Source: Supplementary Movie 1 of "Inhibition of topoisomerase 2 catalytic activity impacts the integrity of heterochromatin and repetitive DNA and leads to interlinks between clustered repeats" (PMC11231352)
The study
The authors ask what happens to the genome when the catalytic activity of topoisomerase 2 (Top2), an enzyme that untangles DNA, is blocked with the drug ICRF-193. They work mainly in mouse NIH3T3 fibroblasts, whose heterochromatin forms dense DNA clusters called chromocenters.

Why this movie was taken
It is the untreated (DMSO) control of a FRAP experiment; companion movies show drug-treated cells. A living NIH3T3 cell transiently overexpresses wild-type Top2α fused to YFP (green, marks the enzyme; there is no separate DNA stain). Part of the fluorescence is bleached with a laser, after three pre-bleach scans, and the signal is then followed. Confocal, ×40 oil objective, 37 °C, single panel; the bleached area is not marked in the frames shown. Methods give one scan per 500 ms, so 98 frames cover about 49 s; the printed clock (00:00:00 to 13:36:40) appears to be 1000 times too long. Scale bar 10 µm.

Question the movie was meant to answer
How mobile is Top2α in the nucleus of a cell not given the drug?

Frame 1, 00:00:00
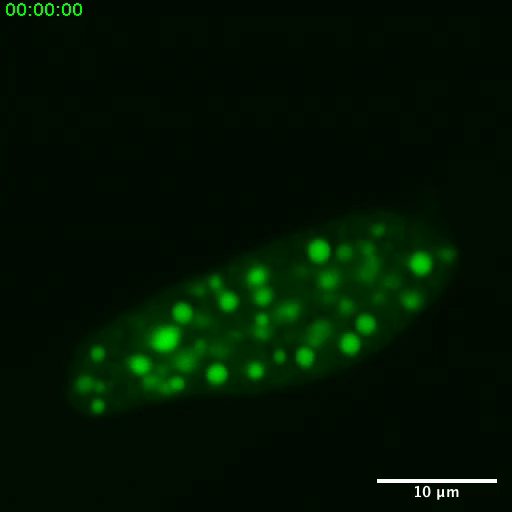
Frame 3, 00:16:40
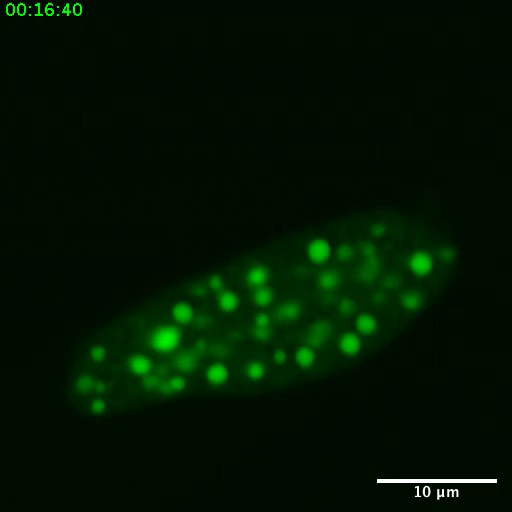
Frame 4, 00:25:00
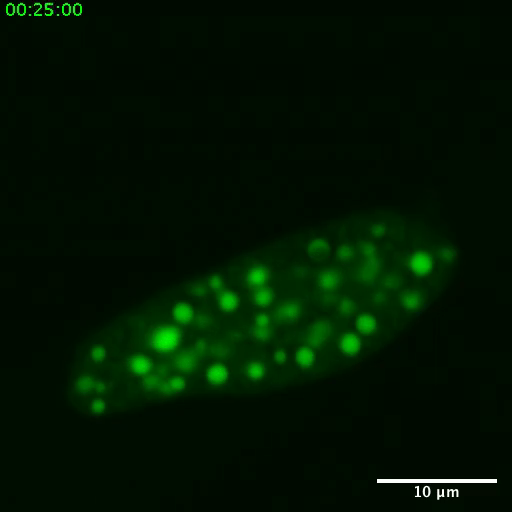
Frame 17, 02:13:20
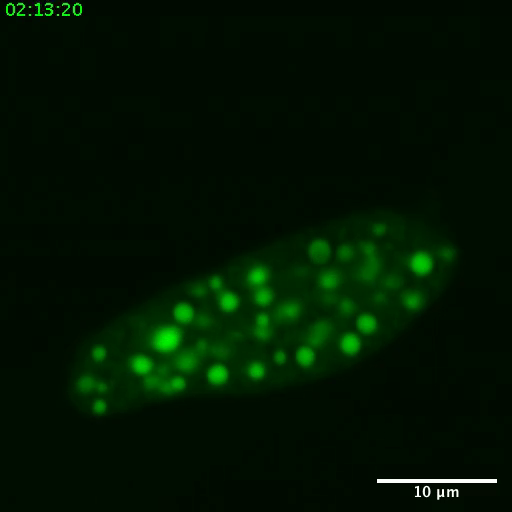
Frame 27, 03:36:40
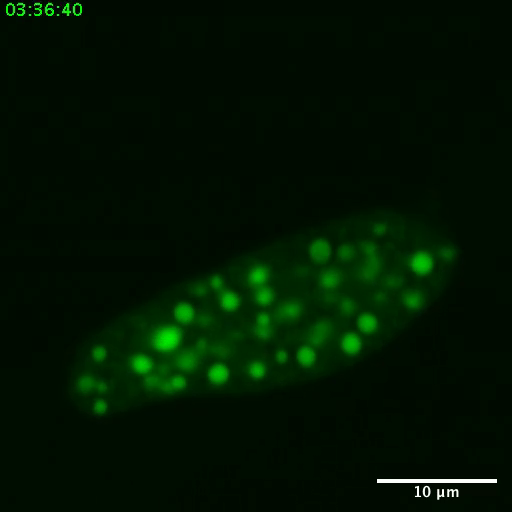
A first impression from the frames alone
The contrast between the two halves fades about three times faster than the cluster as a whole refills. In the measurements in the notes, the two halves differ by about 31 points just after the bleach and by roughly 14 points 6.5 s later, so less than half of the contrast remains. Over the same time the mean deficit falls only from 62 to 47 points, so about three-quarters remains. If Top2α exchanged with the nucleoplasm at the same rate everywhere and did not move inside the cluster, both would shrink by the same factor. They do not, which partly answers the summary's worry that outside exchange alone could erase the contrast. As a rough calculation, for a uniform sphere with a freely open boundary the slowest antisymmetric mode decays only about twice as fast as the slowest mean mode. A ratio near three therefore hints that Top2α moves within the cluster more easily than it leaves, through rebinding or a resistive boundary. The alternative is that the darker half refills faster because it faces the nucleoplasm while the outer half faces the envelope.

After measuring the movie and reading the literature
Bleached Top2α evens out before it refills
In the only unevenly bleached DNA cluster of one untreated mouse cell, the bright-dark difference in Top2α faded about three to four times faster than the cluster regained its fluorescence, which sticky diffusion could explain without any boundary and which does not prove movement inside the cluster.

The tests that would settle the mechanism are missing: there is one unevenly bleached cluster in one untreated cell (1 of 1), no deliberate half-bleach in different orientations, and no raw data. The best single fit belonged to a rival of my preferred reading, although the comparison was unequal.

Top2α is an abundant DNA-untangling enzyme that gathers on mouse chromocenters. In this control FRAP movie one chromocenter was bleached unevenly: its outer half kept 52% and its inner half 29% of the starting signal. The first reader noticed that this difference fades faster than the cluster refills.

That is correct for this cluster. After correction, 42% of the contrast but 76% of the mean deficit remained at 6.5 s, and 14% against 64% at 11.5 s. Fitted rates differ 2.7- to 4.3-fold. Seven of seven unbleached clusters show no such contrast, and the plateau is not lowered, since recovery is still rising at 83%. The one half-bleached cluster under ICRF-193 keeps 87% of its contrast for 47 s.

What causes it is untested. Identical exchange everywhere without internal motion fits badly. A flat outer pole, halves that rise together afterwards, and more depleted nucleoplasm beside the inner half favour redistribution inside the cluster. Against it, the inner pole gains early as much as the zone beside it, diffusion fits leave that pole too dark, and strongly graded exchange with a slow fraction fits best. On half averages the two ideas tie, and a one-pixel drift error could hide the inversion expected from one-sided supply. Redistribution is therefore inferred, at about 60%.

A resistive boundary is not supported. The reader compared with a sphere whose surface is held at the outside level, whereas a chromocenter is fed by slow diffusion through a dilute nucleoplasm. Simulated plain diffusion gives a ratio of 2.1, eight-fold binding without a barrier 2.7, and a strong barrier 4.9. The measured value, about 3 with an uncertainty of 2 to 4, cannot choose. A binding-only model reproduces the curves roughly, with too much late recovery.

The source paper uses the movies only for overall mobility; its Figs S5c and S6g were not supplied. Nearest is PMC7163299, where half-bleached chromocenters show no preferential internal mixing of HP1α or MeCP2. Only the protein is new here. Deliberate half-bleaches of central clusters, beside HP1α, would decide; as it stands, this is a single and probably ordinary example of binding and diffusion.

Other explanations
1. The darker half refills faster because it faces the nucleoplasm (about 28%). For: graded local exchange plus a slow fraction (4 parameters) gives the best fit of all, rmse 0.020, against 0.029 for the 2-parameter diffusion model; the inner pole gains early. The diffusion model was not given a slow fraction, so the comparison is unequal. Against: it needs inner and outer rates about 30-fold apart (0.116 and 0.0036 /s), and the inner surroundings are the more bleached. The simple two-rate version predicts inversion by frame 64 (-0.12), not clearly seen, but a 1 px drift error could hide it. Not excluded.
2. Resistive or condensate-like interface in addition (about 10%). Possible, not required: registration allows log-ratios of 2 to 4, which span free diffusion, binding and a weak barrier.
3. Fully open boundary with fixed outside level: poor fit (rmse 0.075).
4. Drift, blur, compression or reversible YFP bleaching (<5% as whole cause): 7 of 7 unbleached clusters show no contrast, and the one ICRF-193 cluster keeps its contrast with the same fluorophore. Dose-dependent YFP recovery was not tested directly.
5. Depleted pool lowering the plateau: rejected.

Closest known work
Nearest: PMC7163299 (opened): half-bleached chromocenters of mouse fibroblasts; HP1α (n = 35) and MeCP2 (n = 22) show no preferential internal mixing, unlike nucleolar proteins. Same structure and kind of test. Left as new: only the protein, Top2α, in one accidental uneven bleach.
PMC9758202 (opened): calibrated half-FRAP; dips above 10% in the unbleached half mark an interfacial barrier, HP1 at heterochromatin has none. Same logic; Top2α did not come up in the passages read.
PMC9674351 (opened): topoisomerase II forms liquid-like condensates with DNA in vitro. Not half-bleach, not interphase chromocenters.
PMC6429393 (opened): TOP2A FRAP on mitotic chromosomes, exchange half-life of seconds. No internal mixing test.
PMC11507700 (keyword search inside only, no match): abstract reports Top2α condensing chromatin by a phase transition.

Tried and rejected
Uniform local exchange and open-boundary diffusion fit badly. Pool depletion rejected. Rim-first refill of the dark half: the rim is slightly brighter than the centre from the first frame and the gap changes little to frame 27, so it does not decide. An optimiser run with exchange only through the inner face stuck at an unrealistic D and was not used. On half averages alone, two-rate local exchange and diffusion fitted almost equally (rmse 0.0231 and 0.0226). My free-diffusion simulation gives a dip of 0.136 in the unbleached half, above the 10% rule of PMC9758202, so that threshold cannot be carried over. Nucleoplasm on the outer side kept falling (0.92 to about 0.80 at frame 61) for reasons not resolved. Not run: diffusion model with a slow fraction.

